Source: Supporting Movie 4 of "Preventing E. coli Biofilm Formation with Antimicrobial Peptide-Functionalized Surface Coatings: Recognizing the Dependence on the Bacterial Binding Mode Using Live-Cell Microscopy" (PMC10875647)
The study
The authors use label-free live-cell microscopy in a microfluidic glass channel, with automated image analysis, to follow growth, shape and small movements of single E. coli exposed to a short antimicrobial peptide, either dissolved in the medium or covalently attached to the channel floor.

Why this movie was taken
It shows small motions of a wild-type E. coli (K12 MG1655) bound to glass coated with the peptide AMC-25-04, at the late time point, about 160 min into the experiment. A companion movie shows 30 min. LB medium flows past at 100 µL/min, 37 °C. Brightfield, 63x water-immersion objective; no fluorescent marker is shown. Single panel, one rod-shaped bacterium, bright on grey. The camera recorded at 2 frames per second; the movie is said to play at 25 times real speed. The exact frame interval of this file, the scale and the flow direction in the frame are not given.

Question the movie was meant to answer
How does the bound bacterium move around its long axis at this time, how much, and do its centre and two ends move alike?

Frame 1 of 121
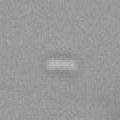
The system is a single *E. coli* K12 cell held on glass by its own envelope, where the outer membrane, with its negatively charged lipopolysaccharide, meets covalently anchored AMC-25-04. Short antimicrobial peptides are typically cationic and amphipathic: they bind lipopolysaccharide and, when free, can insert into and permeabilise the membranes. Anchored peptide may reach only the side of the cell facing the floor. Fimbriae, flagella and surface polymers can add flexible tethers, so a bound rod behaves like a body on springs, jostled by thermal collisions, flow and, if still energised, its flagellar motors. The experiment uses those small motions to probe attachment: equal movement of centre and poles would suggest sliding or rocking as a unit, whereas a freer pole would suggest pivoting about an off-centre anchor.

At about 160 min the bacterium is still on the surface as one straight rod, roughly three to four times longer than wide, with no visible division constriction. It lies along the floor, and its intact outline argues against gross lysis but does not show that it is alive. One pole fades into a dimmer extension, possibly because it is slightly lifted or moving; the stripes along the body are compression, so internal structure cannot be read. Motion cannot be judged from one frame.

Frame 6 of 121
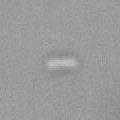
The bacterium is swivelling in the plane of the floor while its attachment keeps it in place. The pole that was dim in the first frame swings by about seven degrees to the other side of the long axis within one frame, then keeps a tilt of a few degrees on that side. Mid-cell follows the dim pole nearly half as far and the opposite pole hardly moves, so the rod turns about a point close to that opposite end and not about its centre. This suggests that the bonds there are stiffer or more numerous. A free rod this size would probably turn much further between frames and drift away, so the tethers hold it.

Thermal collisions could drive this irregular motion; flow fluctuations or flagellar motors could contribute, so it does not show that the cell is alive. The dim extension noted earlier was more likely this sideways-displaced pole than a lifted one. Compression blurs the body edges, so one swing does not fix the pivot exactly.

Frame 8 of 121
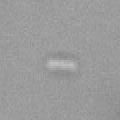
The bacterium reverses its tilt while staying tethered. It holds almost the same orientation for one frame, then within the next the previously dim pole crosses to the other side of the long axis, a turn of about seven degrees. The opposite pole moves the other way by only about a quarter as much and mid-cell follows the dim pole part of the way, so the pivot again lies between mid-cell and the steadier end. A hold followed by a reversal fits random thermal kicks against soft tethers better than a steady push from flow. The swing is complete between neighbouring frames, so its true speed is not resolved.

The rod keeps its position along its own length during the swing. The bonds therefore give sideways at the dim pole without any visible lengthwise slip.

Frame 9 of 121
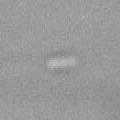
The bacterium swings back the other way within one frame, by about ten degrees, and again the two poles do not move alike. The dim pole crosses to the opposite side of the long axis, while the far pole shifts only slightly the other way. Mid-cell follows the dim pole nearly half as far, so the effective pivot lies off-centre, nearer the brighter pole, as in the swings before.

A likely explanation is that the tethers are stiffer or more numerous toward the brighter pole and leave the other end freer, though a small sideways shift of the whole rod on soft bonds, added to a central rotation, would look similar. The quick reversal still fits thermal kicks against elastic tethers. The freer half also dims, which could mean slight lifting out of focus, but compression changes there too, so that is only a guess.

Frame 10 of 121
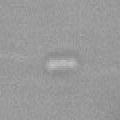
The bacterium gives up part of its last swing, and this time the whole rod shifts as well as turning. The freer pole, called the dim pole in earlier notes, moves back toward the long axis within one frame, yet a tilt of three to four degrees remains on the same side. Mid-cell and the steadier pole move in the same direction by smaller amounts, a few per cent of the cell length. The bonds near the steadier end therefore give sideways too, and are better pictured as stiffer springs than as a fixed hinge. Because one half of the cell was smoothed by compression in the frame before, the size of this sideways shift is uncertain.

The partial return fits elastic tethers pulling the rod back, but a thermal kick in the opposite direction would look the same at this sampling. The freer half also regains its brightness as it returns. It may have settled back into focus, but the compression pattern changes there at the same time, so lifting remains unproven.

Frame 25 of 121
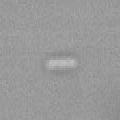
The bacterium keeps rocking about nearly the same resting orientation without drifting, which is the behaviour of a rod held by tethers that neither break nor visibly tighten over this stretch. The freer pole falls to level, moves within about three degrees for several frames, dips once clearly to the other side of the long axis, recovers in the next frame, swings almost five degrees to the first side and ends a few degrees out on that side. The tilts centre on about two degrees toward the first side, so this is the rod's resting angle rather than exactly level.

The steadier pole moves least in most of these swings, though it rises visibly in the one clear dip, consistent with a pivot that lies between mid-cell and that pole. The repeated changes of direction without net rotation fit thermal motion in an elastic trap, while steady flow would mainly set the average orientation. Both halves are similarly bright at the end, giving no new support for a lifted pole.

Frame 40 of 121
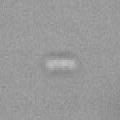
The bacterium makes one of its widest and fastest swings so far, and the tethers restore it. At the start of this stretch the freer pole swings out to about nine degrees; within the next frame it crosses to the other side, a turn of more than eleven degrees, and it dips further before recovering. It then rocks between a few degrees on either side, holds a tilt of about three to five degrees on the first side for several frames, and almost levels at the end.

In the wide swing the steadier pole moves the opposite way by about a quarter as much as the freer pole. The steadier pole is therefore not fixed, and the pivot lies between mid-cell and that pole. Lingering on one side could reflect slow relaxation of soft tethers or a resting tilt set by bond geometry or flow, but so few samples could also show it by chance.

The freer half dims in some tilted frames, but compression changes there too, so lifting stays unproven. The rod also creeps lengthwise toward its steadier end by about four per cent of its length over this stretch. Bonds letting go and re-forming a little further along could do this, as described for cocci on glass (PMC5491521), although a stage shift is not excluded.

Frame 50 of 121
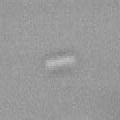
The bacterium makes its widest swing so far about the same off-centre pivot, showing that the tethers leave one half of the cell much freer than the other. The freer pole first leans slightly to one side and returns to level, then leans by about six degrees and drops back just past level; it then leans to that side again and moves further out, reaching a tilt of about eleven degrees. Mid-cell follows part of the way while the steadier pole hardly moves, so the pivot lies toward that pole. A central rotation combined with a small sideways shift of the whole rod would look similar.

A thermal kick against soft bonds can explain the swing, and a resting angle already a couple of degrees to that side makes wide tilts there more likely; a flow push or a slightly changed bond remains possible. Whether the tethers restore the rod is not yet visible. The freer half stays bright even at this wide tilt, which weakens the earlier idea that swinging lifts it out of focus.

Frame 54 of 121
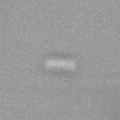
The tethers have held through the wide swing: the bacterium comes back from its tilt of about eleven degrees, so the bond that allowed the swing did not fail. The freer pole gives up more than half of the tilt in shrinking steps over three frames, then drops the rest and crosses slightly to the other side within one frame. Mid-cell follows part of the way and the steadier pole moves much less in the opposite direction, so the return uses the same off-centre pivot as the outward swing.

The first part of this return is slower than the earlier one-frame reversals. For cocci tethered to glass, Brownian motion stays correlated from a small fraction of a second up to several seconds (PMC5491521), so soft bonds that break and re-form could hold the rod back briefly; extra drag near the floor, a chance run of thermal kicks or a slow change in flow could look the same. The crossing weakens the idea of a lasting new lean. The freer half looks dimmest while still tilted, just before the crossing, but that half is smoothed by compression in that frame, so this does not show lifting.

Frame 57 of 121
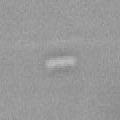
The bacterium levels out, then swings back toward the side of its earlier wide tilt, so its tethers still leave the freer half mobile. The freer pole returns gradually from its slight crossing and the rod lies nearly level for two frames; within the next frame that pole swings out to a tilt of several degrees, a little less than the earlier maximum. Mid-cell follows part of the way and the steadier pole dips only slightly the other way, again placing the pivot between mid-cell and the steadier pole.

This abrupt swing weakens steady extra drag near the floor as the reason for the slow return, because such drag should slow every swing. Brief contacts that form and release, or chance runs of thermal kicks, fit better. The renewed lean makes a resting bias toward this side, set by bonds or flow, somewhat more plausible, but one swing cannot establish it.

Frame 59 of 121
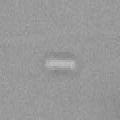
The tethers restore the bacterium again: its renewed lean is lost within two frames, so the bonds still act as a soft trap. The freer pole returns in two steps, first to a slight tilt and then just across the long axis. Mid-cell follows somewhat less than half as far and the steadier pole barely shifts, so the outward swing and return share a pivot toward that steadier pole, where the bonds are probably stiffer or more numerous.

The quick loss of the lean weakens the idea of a strong bias toward that side, from bonds or steady flow, though a weak bias could be hidden by thermal kicks. The return takes longer than the one-frame reversals but less time than the last staged return, as chance runs of kicks would give; brief surface contacts remain possible. The rod keeps its position along its own length throughout, so the bonds give sideways without lengthwise slip.

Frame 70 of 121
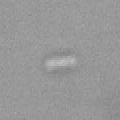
The bacterium leans to the side opposite its wide tilts for about eleven frames, then swings back across within one. The freer pole stays on the dipped side throughout, mostly by one to three degrees, with one deeper dip of five to six degrees that recovers over two frames, partly within the first. It then swings out to about eight degrees on the usual side. In the final swing mid-cell follows nearly half as far and the steadier pole moves only slightly the other way, so the pivot again lies toward that pole.

This spell is longer than independent thermal kicks about the earlier resting angle would readily give. The tethers therefore probably held the rod at a slightly different resting angle for a while, as they would if a bond in the freer half formed with the peptide-coated floor and later let go, or if the bonds shared the load differently. Reversible binding and release of single tethers has been proposed for cocci on glass (PMC5491521). A slow change in flow could look the same. The lean also shows that no strong, constant push holds the freer pole to the usual side.

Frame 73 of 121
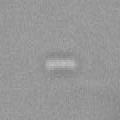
The tethers bring the bacterium back from its latest swing in stages, so the soft trap is intact after another wide excursion. The freer pole gives up part of its tilt within one frame, holds nearly the same lean for the next, then drops close to the long axis, leaving the rod nearly level. Mid-cell follows part of the way while the steadier pole stays almost in place, again putting the pivot toward that end, where the bonds are probably stiffer or more numerous.

The pause partway resembles the earlier slow return. Brief contact between the freer half and the peptide-coated floor could cause it, but thermal kicks opposing the restoring pull would look the same at this sampling. The freer half is slightly dimmer through the tilted frames, most so partway, and bright again when level. Because compression smooths that half whenever it is displaced, this does not show lifting.

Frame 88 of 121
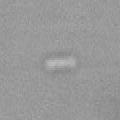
The tethers hold the bacterium within a few degrees of level for most of this stretch, then let it reverse sharply twice in a row. The freer pole dips about four degrees to the side opposite the wide tilts, crosses back, dips again and stays slightly low for a few frames; after a brief recovery it dips by about four degrees once more. At the end it swings up, drops about eight degrees across the long axis within one frame, and swings about nine degrees back to the usual side within the next. Mid-cell follows the freer pole part of the way and the steadier pole moves a smaller distance the other way, so the pivot still lies between mid-cell and the steadier end.

Many small tilts and few wide ones are what thermal kicks in an elastic trap would give, and the repeated dips argue against a strong lean from flow. The last reversals show that the bonds still let the freer half cross freely, so they are probably neither multiplying nor failing on this timescale. The freer half dims, but compression smooths it there, so lifting remains unproven.

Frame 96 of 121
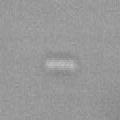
The tethers restore the bacterium three times in quick succession, so the soft trap is still intact. The freer pole drops from its swing to about level within one frame, swings out again to about five degrees on the same side over the next two, and is nearly level again one frame later. After one more near-level frame it swings out to about five degrees a third time, returns within one frame, and then dips slightly to the opposite side. During these swings mid-cell follows part of the way and the steadier pole barely moves, keeping the pivot toward that end.

These one-frame returns are quick enough to suggest that the earlier slow or staged ones were not set by the tethers' basic stiffness and drag; brief extra contacts or chance runs of thermal kicks remain likelier. Repeated swings to the same side fit a resting angle slightly to that side, set by bonds or flow, and the final dip argues against a strong push. The freer half stays bright in the repeat swing, so the dimming just before it is again poor evidence of lifting.

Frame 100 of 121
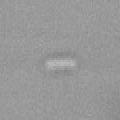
The bacterium rocks back and forth across its resting orientation in small, quick swings, and each still turns about a point toward the steadier end. From its slight dip, the freer pole crosses to about three degrees on the usual side, stays there for a frame, dips again by a similar amount, and then crosses back within one frame. In that final swing mid-cell follows the freer pole a little less than half as far and the steadier pole moves only slightly the other way; the apparent drop of the steadier pole comes mostly from uneven compression there.

The small give at the steadier end fits several soft bonds, stiffer or denser there, better than one rigid anchor. The tilts stay at a few degrees and reverse direction, again fitting thermal motion in an elastic trap rather than a steady push from flow.

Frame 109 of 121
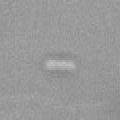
The bacterium makes one full swing from one side of its resting orientation to the other, so the tethers still restore it without stopping it from overshooting. From its slight tilt the rod levels within a frame and rocks by a degree or two either way. The freer pole then swings out to about six degrees on the usual side, holds that lean for about two frames, gives up half of it in the next, passes level in the one after, and ends dipped about three degrees the other way.

The steadier pole moves oppositely by a smaller but visible amount, and mid-cell follows the freer pole part of the way. This supports a pivot between mid-cell and the steadier pole, with several bonds giving rather than one rigid anchor. In water a cell this small has negligible inertia, so the overshoot is not a rebound; a fresh thermal kick is the likeliest cause, with flow fluctuations possible. The brief hold could be passing surface contact or chance.

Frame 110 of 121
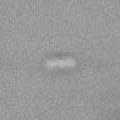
The bacterium reverses its last dip at once, so the tethers still let it cross its resting orientation freely. Within one frame the freer pole moves from about three degrees on the dipped side to about four degrees on the usual side. The steadier pole shifts a smaller distance the other way and mid-cell follows the freer pole more than a third as far, again placing the pivot between mid-cell and the steadier pole, with the bonds at both ends giving somewhat.

Elastic pull from the bonds can account for the return to the resting angle, but not for the crossing beyond it, which probably needed a thermal kick or a flow fluctuation. The speed of this swing also suggests that the hold before the dip was not a lasting stiffening of the bonds. The whole rod looks dimmer and smoother, not just the freer half; a slight focus change or compression could cause this, so it does not show that one end has lifted.

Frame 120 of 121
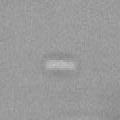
The tethers let the bacterium swing out twice and restore it both times, so they are still soft and intact near the end of the movie. The freer pole first goes a little further out, to about six degrees, and comes partly back; within one frame it then swings to eight or nine degrees on the usual side, and is close to level again two frames later. After a slight dip and small tilts it swings out almost five degrees once more and drops to a dip of about two degrees. In the wide swing mid-cell follows part of the way and the steadier pole moves slightly in the opposite direction.

Over the movie so far, the freer pole therefore moves most, about three to four times as much as the steadier pole, with mid-cell between them. Several compliant bonds, probably stiffer or denser toward the steadier end, would explain this better than one rigid anchor. The rod shows no net rotation. Its centre now sits about five per cent of a cell length nearer the steadier end than at the start, a slow creep and not a release. The rocking fits thermal motion in an elastic trap, but flow or motor contributions are not excluded, and this motion cannot show whether the cell is alive.

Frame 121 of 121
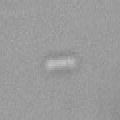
The tethers are still soft enough in the last frame for the bacterium to reverse its dip and cross its resting orientation within one frame. The freer pole moves from slightly dipped to between six and seven degrees out on the usual side. Mid-cell follows only part of the way and the steadier pole stays in place to within the blur, so the pivot again lies toward that end. Bonds that are stiffer or denser there remain the likeliest reason.

Elastic pull could bring the rod back to its resting angle, but the swing beyond it probably needed a thermal kick, with flow or motor contributions possible. The movie therefore ends with the rod tilted, and whether it is restored again cannot be seen. The apparent gap near the freer pole lies at a compression boundary and appears within one frame, far too fast for septation, so it should not be read as a division site.

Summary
A single *E. coli* rod stays bound to peptide-coated glass about 160 min into the experiment. Its envelope probably holds on through several soft contacts, such as lipopolysaccharide bound to peptide and perhaps fimbriae or surface polymers. These act as springs, while thermal collisions, and possibly flow or flagellar motors, jostle the cell. The frame interval is not given; if every 2-per-second camera frame was kept, the movie spans about one minute.

The cell rocks in the plane of the floor throughout, often reversing within one frame. Most tilts are a few degrees. Wider swings reach about nine degrees at frame 26, eleven at frame 50 and eight or so at frames 57, 70 and 113; all are restored, and a last one at frame 121 is cut off by the movie's end. From frames 59 to 69 the cell instead leans slightly to the opposite side. The cell shows no net rotation, detachment, gross lysis or clear division, but its centre creeps toward the steadier end by about five per cent of its length, mostly in frames 25–42, unless the stage moved.

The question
The movie answers this for rocking within the floor plane. The tilt averages about two degrees, with a standard deviation of 3.4 degrees, and ranges from about five degrees on one side to eleven on the other. Centre and ends do not move alike: the sideways scatter is about 5% of the cell length at the freer pole, 2% at mid-cell and 1.4% at the steadier pole. The cell turns about a point roughly two thirds of the way from mid-cell to the steadier pole, in all parts of the movie. Frames 8–9, 26–27, 50–54 and 120–121 show this best. Without a scale, distances cannot be given in micrometres, and rolling about the long axis cannot be seen.

In the companion movie, matched by file order as the 30 min one, the cell rocks more widely (standard deviation 4.8 degrees), its steadier pole moves more (3.7% of its length) and its pivot lies only about a third of the way from mid-cell. That fits a firmer hold at one end later on, but it compares only one cell at each time.

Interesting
First, the pivot stays off-centre from swing to swing, and its apparent scatter could be measurement error. Bonds that are stiffer or denser toward one end would explain this, while the small give there argues against a rigid hinge. Confidence is moderate, because sideways shifts plus rotation can look similar. Faster, uncompressed recordings with TIRF or interference imaging of the contacts would test it.

Second, the lean of frames 59–69 lasts longer than chance would readily give, and the rod creeps lengthwise. Bonds that let go and re-form, as proposed for cocci on glass (PMC5491521), could do both; a change in flow or a stage shift could mimic them. Confidence is low to moderate. By contrast, the tilt otherwise keeps almost no memory beyond one or two frames, so the slow or staged returns (frames 50–54, 70–73) may be chance. Longer recordings on peptide-coated and bare glass, and mutants lacking fimbriae, would test this.

Third, the wider tilts mostly go to one side when judged from level, but the tilts are symmetric about a resting angle of about two degrees. Bond geometry or flow could set that angle; it is no sign of a one-sided push. Confidence is moderate. Stopping or reversing flow would test for flow; non-motile mutants and killed cells would test for motors and other active contributions.

